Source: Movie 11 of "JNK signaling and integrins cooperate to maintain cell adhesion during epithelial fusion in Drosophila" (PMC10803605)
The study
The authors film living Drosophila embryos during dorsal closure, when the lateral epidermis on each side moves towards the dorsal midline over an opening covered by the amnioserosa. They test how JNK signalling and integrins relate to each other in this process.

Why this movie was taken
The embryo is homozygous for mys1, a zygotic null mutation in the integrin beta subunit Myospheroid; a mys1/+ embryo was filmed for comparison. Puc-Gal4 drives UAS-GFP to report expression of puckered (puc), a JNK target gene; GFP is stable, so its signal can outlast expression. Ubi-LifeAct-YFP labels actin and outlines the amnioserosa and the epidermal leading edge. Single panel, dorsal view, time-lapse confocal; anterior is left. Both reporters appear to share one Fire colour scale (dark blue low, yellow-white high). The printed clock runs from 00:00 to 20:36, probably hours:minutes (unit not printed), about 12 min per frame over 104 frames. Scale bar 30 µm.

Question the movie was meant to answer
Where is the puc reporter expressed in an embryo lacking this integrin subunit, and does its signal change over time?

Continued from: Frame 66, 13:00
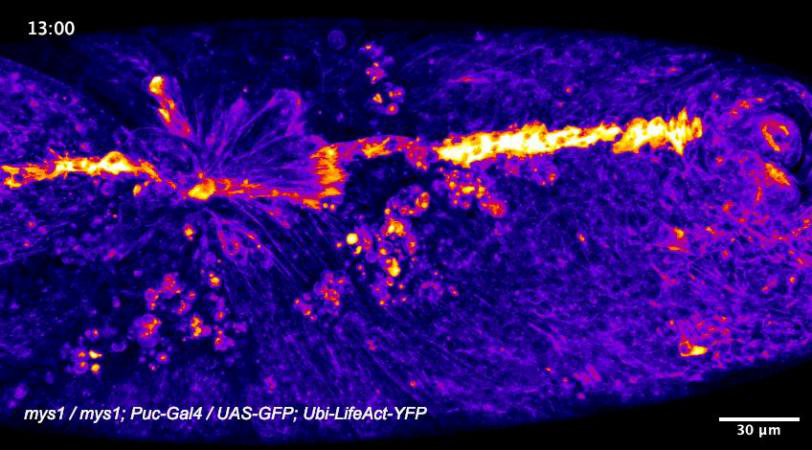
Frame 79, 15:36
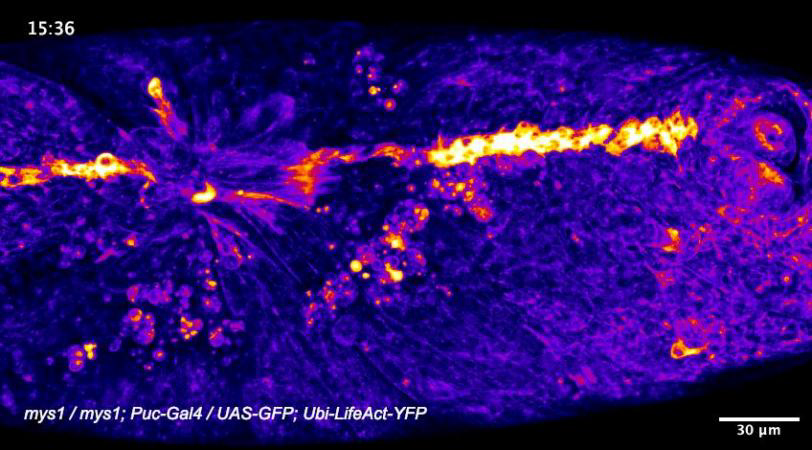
The puckered epidermis keeps drawing the free edge anteriorly, but the wound is being stretched lengthwise and does not close. The transverse edge moves slowly and fairly steadily to within about 38 µm of the contractile mass, from 48 µm, and shortens from about 22 to 18 µm across. Its gap to the posterior seam stays open at about 35–40 µm. The bridge across that gap lengthens, thins and becomes beaded, so it probably carries tension passively. On one side of the mass, radiating folds give way by about 14:48 to parallel streaks running toward the edge, suggesting that tension is aligning along the body axis. The mass itself condenses into a brighter crescent, consistent with continued actomyosin contraction.

Signal in the edge goes on falling, with its brightest area more than halved since 13:00, and the strip joining it to the mass dims too. Stable GFP in intact cells should not fade this quickly, so thinning, focus or loosening actin probably dominates, and the case for wound-induced puc expression there weakens. The first flank's narrow segment and the posterior seam stay bright, the seam with rounder-looking cells, still consistent with retained GFP. The clusters of round bodies barely move.

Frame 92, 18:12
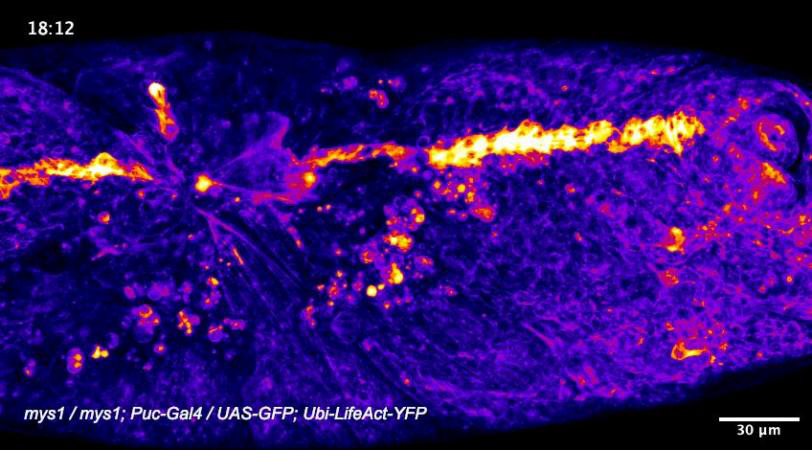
The puckered epidermis stops drawing the free edge anteriorly and rearranges locally, so the wound settles into an open, apparently stalled state. The contractile mass condenses from a crescent to an angular knot about 6 µm across. Its distance to the edge nevertheless stays near 38 µm, and the gap to the seam remains open. The strip joining mass and edge fades from the mass end, leaving a thin thread, which probably means less force is transmitted. The parallel streaks give way to a diffuse web connected to a lateral fold that tilts posteriorly, consistent with slackening or folding epidermis.

The transverse edge rounds up and dims except for one compact bright body, perhaps a contracting or dying cell. The bridge to the seam instead thickens and brightens, weakening my view that it was a passively thinning tether. Tissue packing could explain this, though local puc expression remains possible. The posterior seam and clusters of round bodies change little; sustained seam signal still fits stable GFP.

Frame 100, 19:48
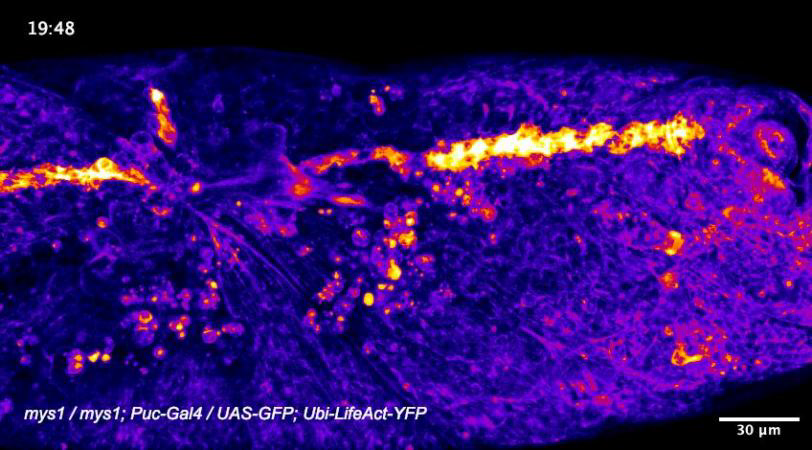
The puckered epidermis loses its last organised links, so the stalled wound slackens rather than closes. By 18:48 the thread from knot to free edge has gone, and the diffuse web folds into one narrow band between them over the next half hour. The knot then shrinks from about 6 to 4 µm and dims, yet its distance from the edge stays near 38 µm. This suggests that the actomyosin focus is disassembling or its cells are dying, with little force transmitted.

The edge's bright body persists until about 19:12, then dims as an elongated bright segment about 12 µm long appears just posterior to it. Faint strands run from this segment to the edge, so it is more likely a protrusion or fold of the margin than a shed cell, although it could have moved into focus. Pale round bodies also gather beside the edge, perhaps haemocytes or debris.

The bridge to the seam arches and dims slightly, giving no further support for the local puc expression suggested at 18:12. The posterior seam stays bright while fragments fade, consistent with stable GFP retained in intact fused epidermis.

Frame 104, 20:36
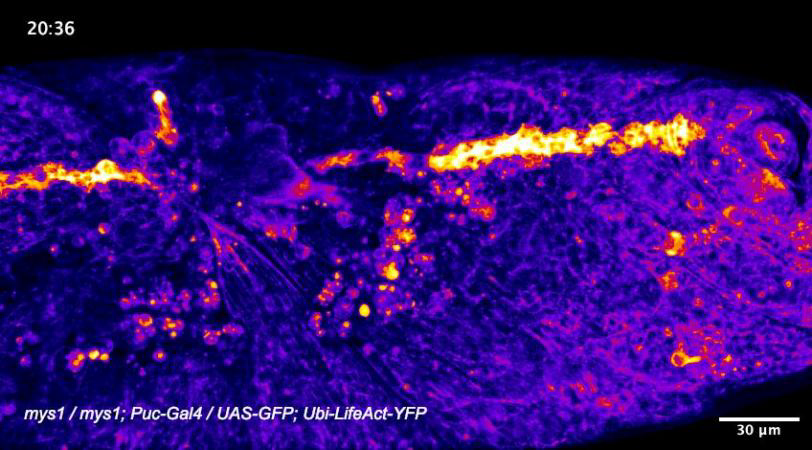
The wound stays open to the last frame, and its remaining contractile and edge tissue keeps losing organisation. The narrow band between knot and free edge fades over two or three frames and is gone by 20:24, while the knot shrinks to a faint spot. Knot and edge nevertheless stay about 38–39 µm apart, so the band probably carried little load by then. Folds still converge near the knot, perhaps as fixed puckers, possibly stiffened by cuticle, rather than sites of active pull. The bridge's anterior end thins and separates from the edge.

The elongated segment draws back towards the edge by 20:12, then blurs into a diffuse skirt around it, as expected of an attached protrusion or fold.

The posterior seam, the anterior seam and the first flank's narrow anterior-lateral segment stay bright, the posterior seam dimming only slightly. Signal thus persists in coherent epidermis hours after integrin-deficient closure failed, with no general loss, but stable GFP cannot show whether JNK still drives puc.

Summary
Dorsal closure depends on the amnioserosa and the actin-rich leading edges of the epidermis pulling together while staying attached to each other. Integrin normally supports these attachments, and maternal protein probably carries this mutant through early closure. The opening shrinks until about 01:12, then its anterior end slips. The amnioserosa tears from the epidermis, with wide separation by 02:36 and general dehiscence by 03:12. It breaks into loose cells by about 04:24, and the freed leading edges recoil and fragment by 04:36. The fused posterior seam mostly holds, although its torn front frays and sheds cells by 08:36.

Remnants contract into a small actin-rich mass between 05:36 and 07:36. From 06:12 to about 09:00 the anterior epidermis slides back by roughly 25–45 µm, bringing its bright fused seam into view and covering part of the opening. Surrounding tissue puckers around the mass. A free edge moves towards it until about 15:36, then stalls, and the knot fades by 20:36 with the gap still open. Actomyosin contraction therefore probably continues after anchorage fails, but does not restore closure.

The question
Largely answered for location and signal, not for current JNK activity. Reporter-compatible signal marks the leading edge, then cell-shaped streaks along the margin (01:36–03:12) and the fused seams. The amnioserosa signal is probably mostly LifeAct, because it is bright with LifeAct alone and dim in the mys1/+ reporter embryo. The signal does change: the posterior seam brightens about threefold on the display scale between 01:36 and 06:12, while the tissue ahead tears, then levels off near the display ceiling from about 08:36 and dims slightly at the end. The mys1/+ embryo also brightens at the leading edge and seam, but along the whole closed midline. Here sustained signal is found mainly where sheets fused, in the posterior and anterior seams, plus one narrow first-flank segment. It is lost along most of the detached leading edge, much of it abruptly as tissue recoils or disintegrates (04:36, 08:36). Slower loss of expression in freed cells cannot be excluded. In a companion mys1 movie the JNK sensor becomes nuclear, indicating low JNK, across the posterior dorsal epidermis after the tear, so late seam brightness is probably retained GFP. Scale and labels differ between embryos, so levels cannot be compared.

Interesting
1. The posterior seam survives forces that tear the amnioserosa away and break the leading edges, and gains reporter meanwhile (01:36–06:12). Epidermal fusion may need less zygotic integrin, relying on cadherin junctions. Confidence is high for survival and brightening, moderate for cause. Laser cuts with E-cadherin imaging, or reduced E-cadherin in this mutant, would test it.

2. Cell-like streaks brighten at the transverse edge, peaking at about 11:30 and fading by 13:00–15:36, while a first-flank segment brightens by 10:24 and stays bright. Wounding may switch on puc anew, as in larval epidermis (PMC479041). Confidence is low for the edge, whose fading is fast for stable GFP, and moderate for the segment. A short-lived or photoconvertible puc reporter with a spectrally separate actin marker, with and without blocked JNK, would test this.

3. Large round bodies with several bright inclusions gather around the torn tissue (04:12–06:48). Similar bodies form as the amnioserosa breaks up in a mys1 embryo with LifeAct alone, so many may be dissociated amnioserosa cells; others may be haemocytes engulfing debris. Confidence is moderate that both origins are possible, low for their proportions. Haemocyte, amnioserosa and caspase markers, filmed at one-minute intervals, would identify them and separate migration from passive flow.

